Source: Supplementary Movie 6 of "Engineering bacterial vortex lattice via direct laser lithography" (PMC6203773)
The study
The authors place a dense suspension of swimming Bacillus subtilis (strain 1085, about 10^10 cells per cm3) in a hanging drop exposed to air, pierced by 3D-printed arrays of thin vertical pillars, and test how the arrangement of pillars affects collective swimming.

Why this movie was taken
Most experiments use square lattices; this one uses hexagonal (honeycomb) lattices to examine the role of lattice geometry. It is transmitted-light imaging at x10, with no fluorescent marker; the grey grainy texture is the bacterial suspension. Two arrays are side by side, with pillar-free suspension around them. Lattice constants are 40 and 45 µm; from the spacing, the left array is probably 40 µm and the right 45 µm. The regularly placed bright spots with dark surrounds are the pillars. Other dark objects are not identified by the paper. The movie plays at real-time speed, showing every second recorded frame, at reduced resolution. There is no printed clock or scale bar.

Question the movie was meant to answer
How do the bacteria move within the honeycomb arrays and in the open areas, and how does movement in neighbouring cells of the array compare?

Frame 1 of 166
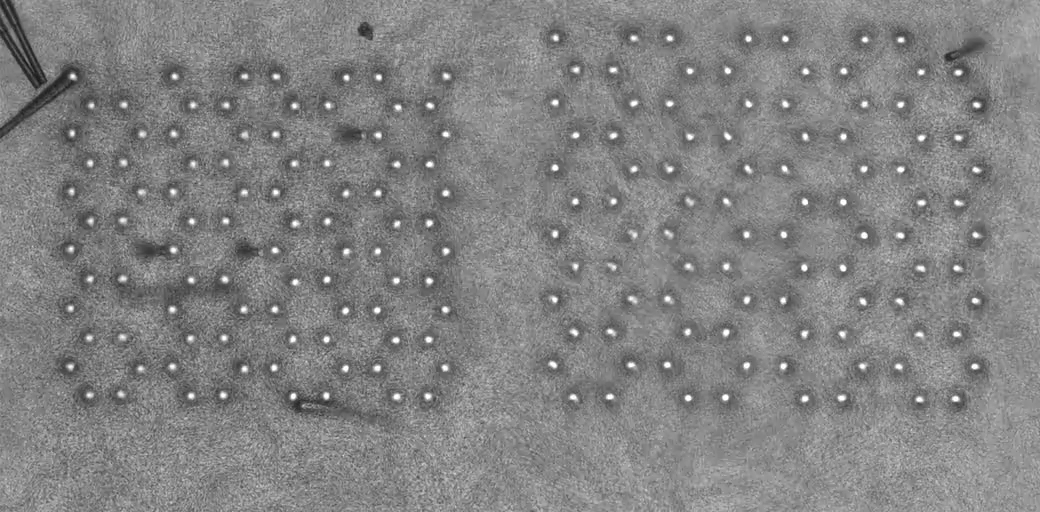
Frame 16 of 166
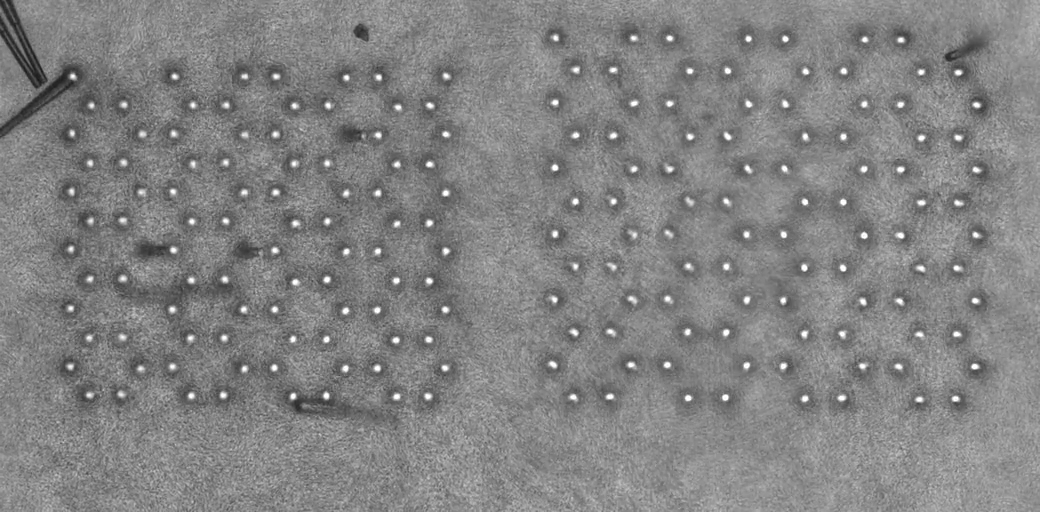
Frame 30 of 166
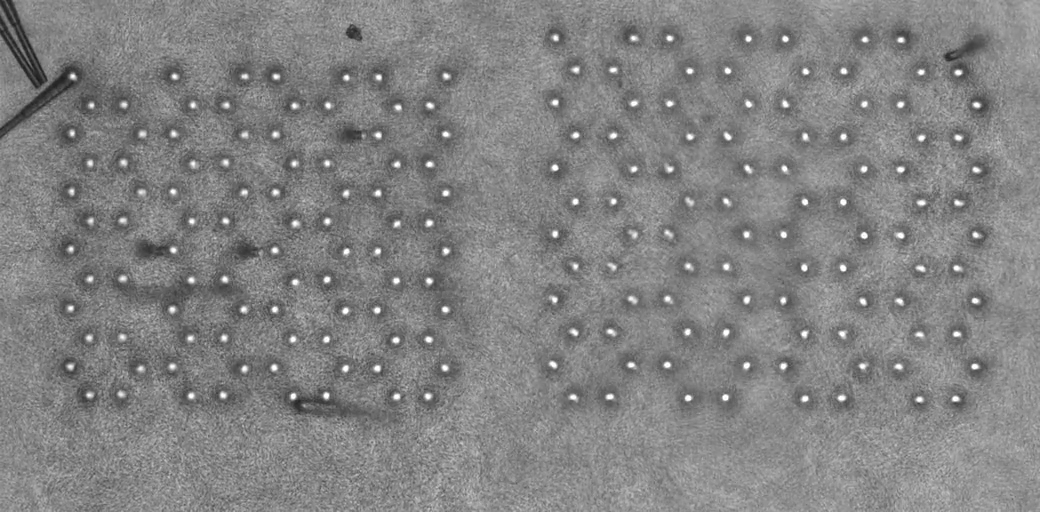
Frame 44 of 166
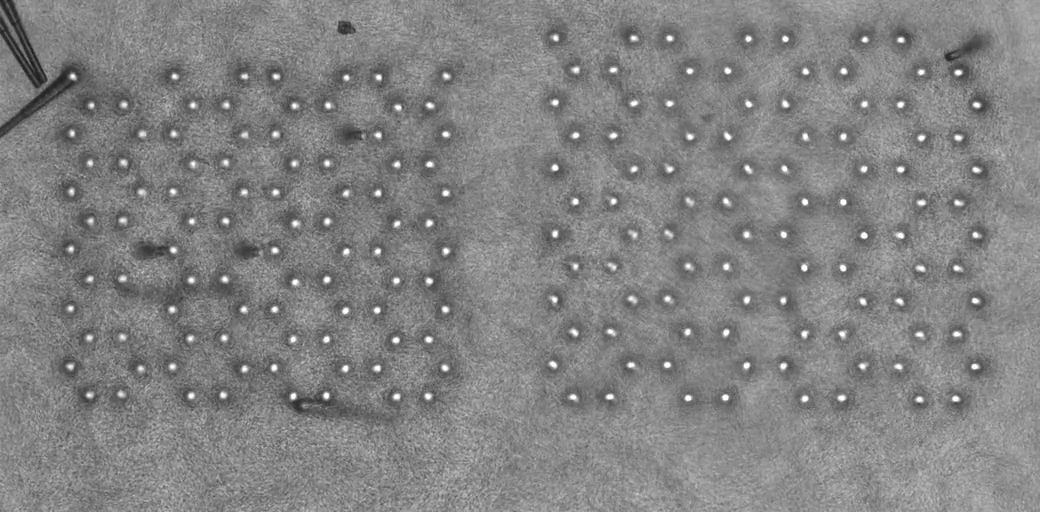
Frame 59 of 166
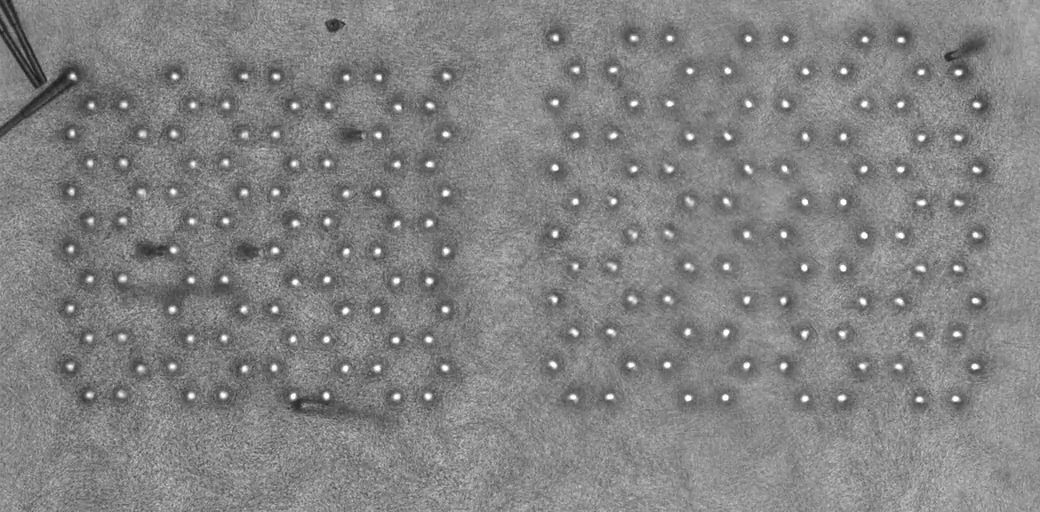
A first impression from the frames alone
Neighbour order falls well short of what geometric frustration alone would allow. The compartments of a pillar honeycomb form a triangular lattice. From Ising antiferromagnet theory, frustration still permits up to two-thirds of neighbour pairs to oppose, with no trio all turning alike. The notes measured 51% opposite pairs (left) and 54% (right), close to the random value of 50%. About two-thirds of compartments rotate clearly at any time, so missing rotation does not explain it. Inference: frustration cannot be the whole cause. Coupling between compartments must be weak or overwhelmed by active fluctuations, perhaps because 40 to 45 µm lattices give compartments poorly matched to the natural vortex, or because the openings are dominated by pillar drag. The 92% found in the square lattice was at 70 µm spacing, so geometry and size are confounded.

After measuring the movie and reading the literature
Honeycomb bacterial swirls turn in nearly random directions
In two pillar honeycombs in one six-second movie, neighbouring pools of swimming bacteria spun in opposite directions only 53% and 56% of the time, close to a coin toss and below the 59-63% expected if geometry alone spoiled the order of a comparable square grid, though why is untested.

The deciding experiment, a non-frustrated array with the same gaps in the same suspension, does not exist among these movies. The cause is therefore untested.

The first reader noticed that neighbouring honeycomb compartments oppose each other barely more than by chance, and argued that frustration cannot be the whole reason. The observation holds in 2 of 2 arrays: 53% (left) and 56% (right) of 13,120 pair-frames each are opposite, from 82 pairs. The right array departs slightly from independent cells (p about 0.01); the left does not. All-alike trios, 21% and 15% against 25%, restate the pair count.

The authors already report this. The text calls orientations random, and Supplementary Fig. 9b plots the neighbour correlation around zero for 30 s. They invoke frustration; a referee suspected the pillars hardly mattered.

Is frustration enough? Two-thirds is a zero-noise limit and too strict. I took coupling from Movie 3's 50 um square array, slowed about as much as the honeycomb (17% of open speed against about 20%). It still shows 80% opposite pairs. That coupling on the honeycomb's neighbour graph predicts 62-63% for two-state spins and 59% for soft spins, 71% among strong rotators; observed values are 53-56% and 57-59%. None of 250 six-second two-state runs at coupling 0.3 or above fell to 56%. An imaginary honeycomb on pillar-free suspension gives 52-53%.

Three measurements cut the other way. The soft-spin gap is only 3-6 points, and its six-second spread was not simulated. Movie 1's 50 um array (9 cells, nearly stalled) is only 58% opposite; coupling taken from it predicts 56-57%, leaving no shortfall in the right array. The strongest fifth of rotators reach 63-66% opposite with 1 of 31 and 3 of 68 trios alike, too few to decide. So frustration explains most of the drop, and further weakening is only somewhat likelier than not.

Two supporting reasons need correction. Compartments do not rotate freely: flow is about 5 um/s against 26 outside, and this suspension is slower than in the square movies (53-74 um/s). Relative slowing alone does not remove order (two of three slowed squares stay ordered), but low absolute speed is not excluded. Nor is compartment size badly confounded: inscribed diameters were chosen near 70 um. Gap width and pillars per compartment do differ.

Limits: one honeycomb movie, 6 s, coupling borrowed from another suspension. This is a sharper reading of a published null result.

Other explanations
1. Frustration alone (the authors' reading), about 30%. For: lowers expected opposition from 80% to 59-63% at matched coupling, most of the drop; a weaker calibration (Movie 1, 50 um) removes the right array's shortfall; strongest rotators reach 63-66% opposite with few alike trios. Against: strong rotators above median (0.57-0.59 against 0.71), chi and trios fall short of soft-spin prediction; the paper's 30 s trace averages near zero by eye.
2. Slow flow or low activity as the main cause, about 25%. For: array speed about 20% of open; open speed about 26 um/s against 53-74 in the square movies; Movie 1's 50 um array, nearly stalled, is near-random. In absolute terms the honeycomb (about 5 um/s) is slower than the ordered slowed squares (about 8 and 13) and just above the disordered one (about 3), so absolute speed is not excluded. Against: at equal relative slowing, Movie 3's 50 um and Movie 1's 60 um arrays keep chi -0.88 and -0.77.
3. Wrong cell size, about 10%. Against: inscribed diameters 69-78 um were chosen to match the 70 um vortex; areas equal squares of 64-73 um, within the ordered range. Size is therefore less confounded than the first reader wrote.
4. Measurement failure or 6 s sampling, about 10%. For: few independent configurations. Against: same method finds 94% in a coarser movie; the authors' longer analysis (78 s stated) agrees.
These overlap.

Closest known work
PMC6203773 (source; the only paper opened) is the nearest: same arrays, same near-zero neighbour correlation, attributed to frustration. What is left as new is only the quantitative comparison with frustrated models at matched coupling and the speed measurements.
Wioland et al. 2016 Nat. Phys. (cited there; not opened, not found in PMC): per the source and its referee, ferromagnetic order in triangular vortex lattices, lost at gaps above about 20-25 um, so disorder at 26-31 um gaps is expected.
PMC11343025 (not opened; abstract opening): antiferromagnetic Ising coupling in a triangular vortex lattice of light; different system.
PMC11929451 (not opened; abstract opening): bacterial vortices in single wells; no lattice.
Theory on obstacle lattices (Reinken and colleagues) is recalled from memory; checks did not return it, so novelty against it is unchecked.

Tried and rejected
Time-shifted surrogates: rejected as the null, because over half of spin variance is static over 6 s; replaced by random signs per cell. Smaller ROI (0.7): order slightly weaker still, opposite 0.526 and 0.550. Lag-1 velocimetry for the honeycomb: slow flow too near zero; lag 3 used. Movie 3 lag-2 open-area speeds: noisy (correlation 0.59 at first step), replaced by lag 1; the 50 um square reads 75.5% opposite at lag 2 and 80% at lag 1, so its calibration is uncertain by about 5 points. Damaged left cells excluded: overall fraction unchanged. Trio counting as an independent test: rejected, tied to pair counts. Two-thirds as benchmark: rejected in favour of finite-noise, finite-array models.

